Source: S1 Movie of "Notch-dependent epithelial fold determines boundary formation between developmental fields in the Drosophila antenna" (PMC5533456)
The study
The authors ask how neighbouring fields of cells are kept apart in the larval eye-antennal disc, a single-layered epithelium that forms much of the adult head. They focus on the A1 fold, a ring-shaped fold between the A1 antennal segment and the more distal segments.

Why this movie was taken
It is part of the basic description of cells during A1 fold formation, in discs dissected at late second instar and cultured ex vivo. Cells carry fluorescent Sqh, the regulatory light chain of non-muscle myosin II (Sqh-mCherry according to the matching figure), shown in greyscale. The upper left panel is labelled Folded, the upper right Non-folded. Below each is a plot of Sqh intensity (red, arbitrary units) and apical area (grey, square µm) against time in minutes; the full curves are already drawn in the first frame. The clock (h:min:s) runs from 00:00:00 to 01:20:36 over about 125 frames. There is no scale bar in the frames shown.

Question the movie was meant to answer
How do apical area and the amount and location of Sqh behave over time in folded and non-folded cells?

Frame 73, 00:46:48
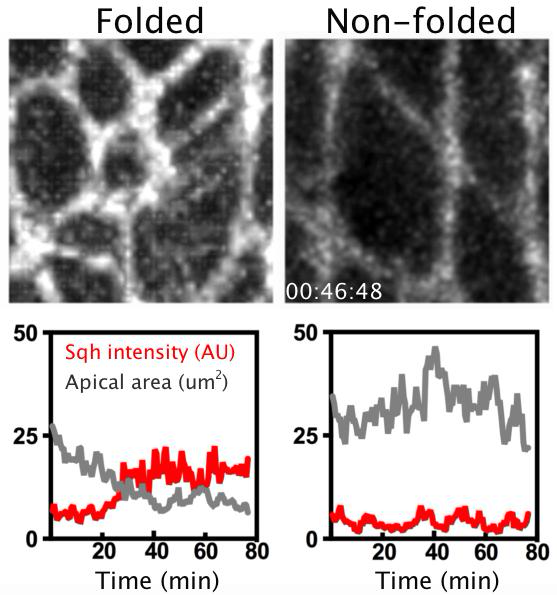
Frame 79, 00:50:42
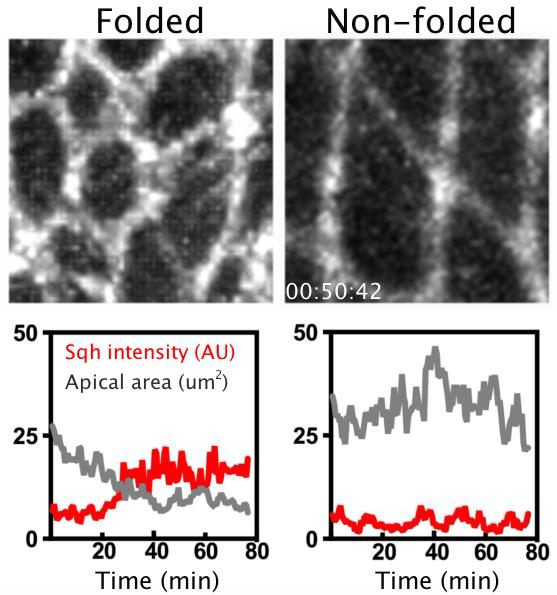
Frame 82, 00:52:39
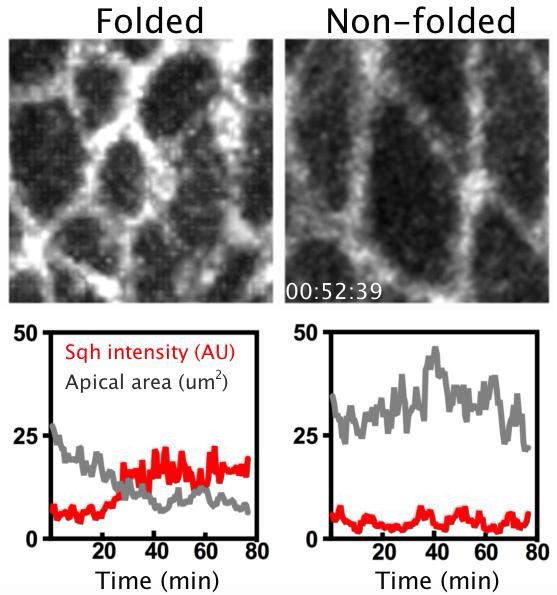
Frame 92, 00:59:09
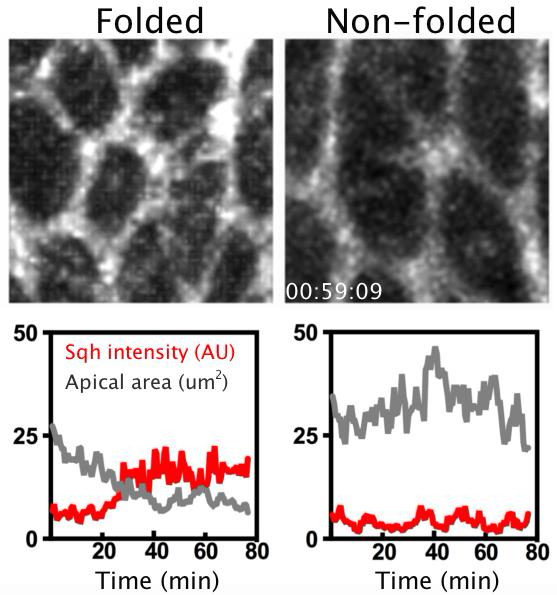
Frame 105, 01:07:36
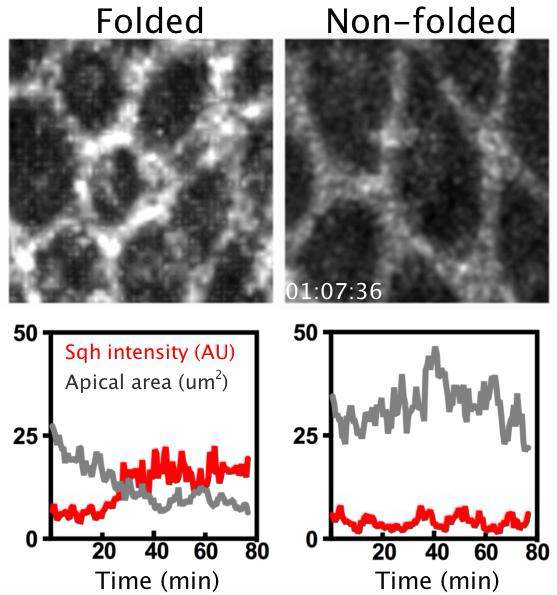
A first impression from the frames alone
A neighbour seems to close its apex completely and leave the intense Sqh body seen later beside the folded cell. Frames: at 71-75 a narrow apex lies between two parallel Sqh borders next to the folded cell. At 89-93 only a small dark triangle remains in about that place. By 96 there is no open apex there, and an intense Sqh cluster occupies the spot. At 105 the cluster looks loop-like, and at 114 it is a compact body with a darker centre, still visible at 117. The notes treat the body at 114 as an isolated junction cluster or bleb. Inference: it may be the remnant of a fully constricted apex, so this cell would constrict further than the tracked one and might leave the surface (delamination, extrusion, or burial in the fold). Established knowledge: delaminating epithelial cells often close the apex with a contractile actomyosin ring. Identity is uncertain around 78-86, where the narrow cell is hard to follow.

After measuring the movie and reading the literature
Bright myosin spot: not shown a vanished cell
In one movie of a fly head tissue that is starting to fold, one thin cell appears to narrow, but the cell corner beside it was already bright with myosin while that cell was still open, so the bright spot seen later is not shown to be the remains of a closed or expelled cell.

The tests that could prove a cell left the sheet (junction marker, z-stack, death marker) do not exist for this movie, so what follows concerns one cell in one movie, and its fate stays open.

When the A1 fold forms, cells along a ring shrink their apical faces. The first reader saw a narrow neighbour apparently shut completely and took a bright myosin body seen later as its remnant.

Both ingredients are there. At frames 75-76 a thin dark apex lies between the dark cell above and the hazy cell below, and a small dark island remains at 89-94. A compact bright body with a darker centre is present at about 114-118.

The link between them is weak. The apex has not gone by 96: gap depth is 72 grey levels at 75, 70 at 93, 80 at 103 and 83 at 111, and exceeds 20 in 15 of 19 frames at 96-114. A noisier test agrees. The body is beside the gap, not in its place: they are 36-43 pixels apart at 94 and 111, and bright body and open gap coexist in 10 of 12 frames at 102-113. The corner was also bright beforehand, in the top 5% of the panel in 29 of 32 frames before 96.

Some measurements go against me. The gap disappears from the profile at 114-120 (0 of 7 frames) exactly when the body is compact and brightest. Brightness does not fade at 121-125; only its shape and position change, by eye. Brightness does not follow gap depth (rho -0.12, p 0.34), so I do not claim a pulse linked to the gap. My first automatic marker slipped and was replaced. Both gap tests give false positives on ordinary borders. The gap also vanished at 77-81 and came back, so the cell's identity is inferred. A late closure therefore remains possible, although a slit is still visible by eye at 118, 122 and 124.

The paper makes narrowing ordinary. Fold cells fall to a few square micrometres on average over five hours and become slivers. Figure 3F shows these frames with the tracked outline running along the bright patch; Figure 3G shows similar bodies between fold cells. Sqh-GFP puncta are common in both other movies, which cannot resolve this event. Notum extrusion builds a late myosin ring round the closing cell, which was not seen here.

Verdict: narrow apex and bright body seen; remnant or extrusion not supported.

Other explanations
1. Complete closure of the strip cell, with the compact body as its remnant (first reader).
FOR: small triangle near the body; gap lost at 114-120 as the body becomes compact.
AGAINST: bright corner and open gap coexist in 10/12 frames at 102-113, side by side; no ring closing round the gap was seen. About 7%.

2. The strip cell closes or sinks only at about frame 114 or later, with the body a separate accumulation.
FOR: profile open in 0/11 frames at 115-125, basin open in 3/11.
AGAINST: a grey or dark slit is seen by eye at 118, 122 and 124; an earlier loss at 77-81 reversed; only about 6-7 min of movie remain. About 18%. This can be ordinary constriction and overlaps the best explanation.

3. The lower border of the strip is a medial Sqh streak in H or a projection effect.
FOR: parallel streaks in H at about 42-60; a line inside H is positive in 58% of frames; the images are cropped 3D projections.
AGAINST: bordered dark islands at 89-94 and 109-111. About 15%.

4. The 114-118 body is a bleb or debris above the junctions.
FOR: round, darker centre; round puncta across S2 and S3.
AGAINST: it stays at the corner and merges with borders at 108 and 120-124. About 10%.

These are not all exclusive.

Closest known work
- Nearest: PMC5533456 (source, opened). Same tissue and movie; fold cells shrink to very small apices with periodic Sqh. What is left as new: at most one late, unverified loss of one apex.
- PMC9233712 (passages opened): pupal notum extrusion, about 30 min, with a supracellular myosin cable in the last 10 min. Same: apical closure. Differs: a ring round the closing cell there; here a bright corner to one side, already bright earlier.
- PMC6658619 (passages opened): dying leg-fold cells have a narrow apex and an apico-basal myosin cable. Differs: this needs z and death markers, absent here.
- PMC11058088 and PMC6894751: abstracts only, background on folds and vertices.

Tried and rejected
- First automatic marker for body A: slipped to other corners at 82-88 and 122-125, so replaced by hand marks. My earlier statements that the body faded at 85 and by 122 are withdrawn as brightness claims.
- Body brightness against gap depth: no correlation.
- Blob detection: fires on many corners, not specific.
- Inside-H line as a clean negative control: its window can include real borders.
- Basin test as sole evidence: 20/62 false positives at V-U.
- Following the cell's identity through 77-87: not secured.
- S2 and S3 movies as replication: resolution too low.

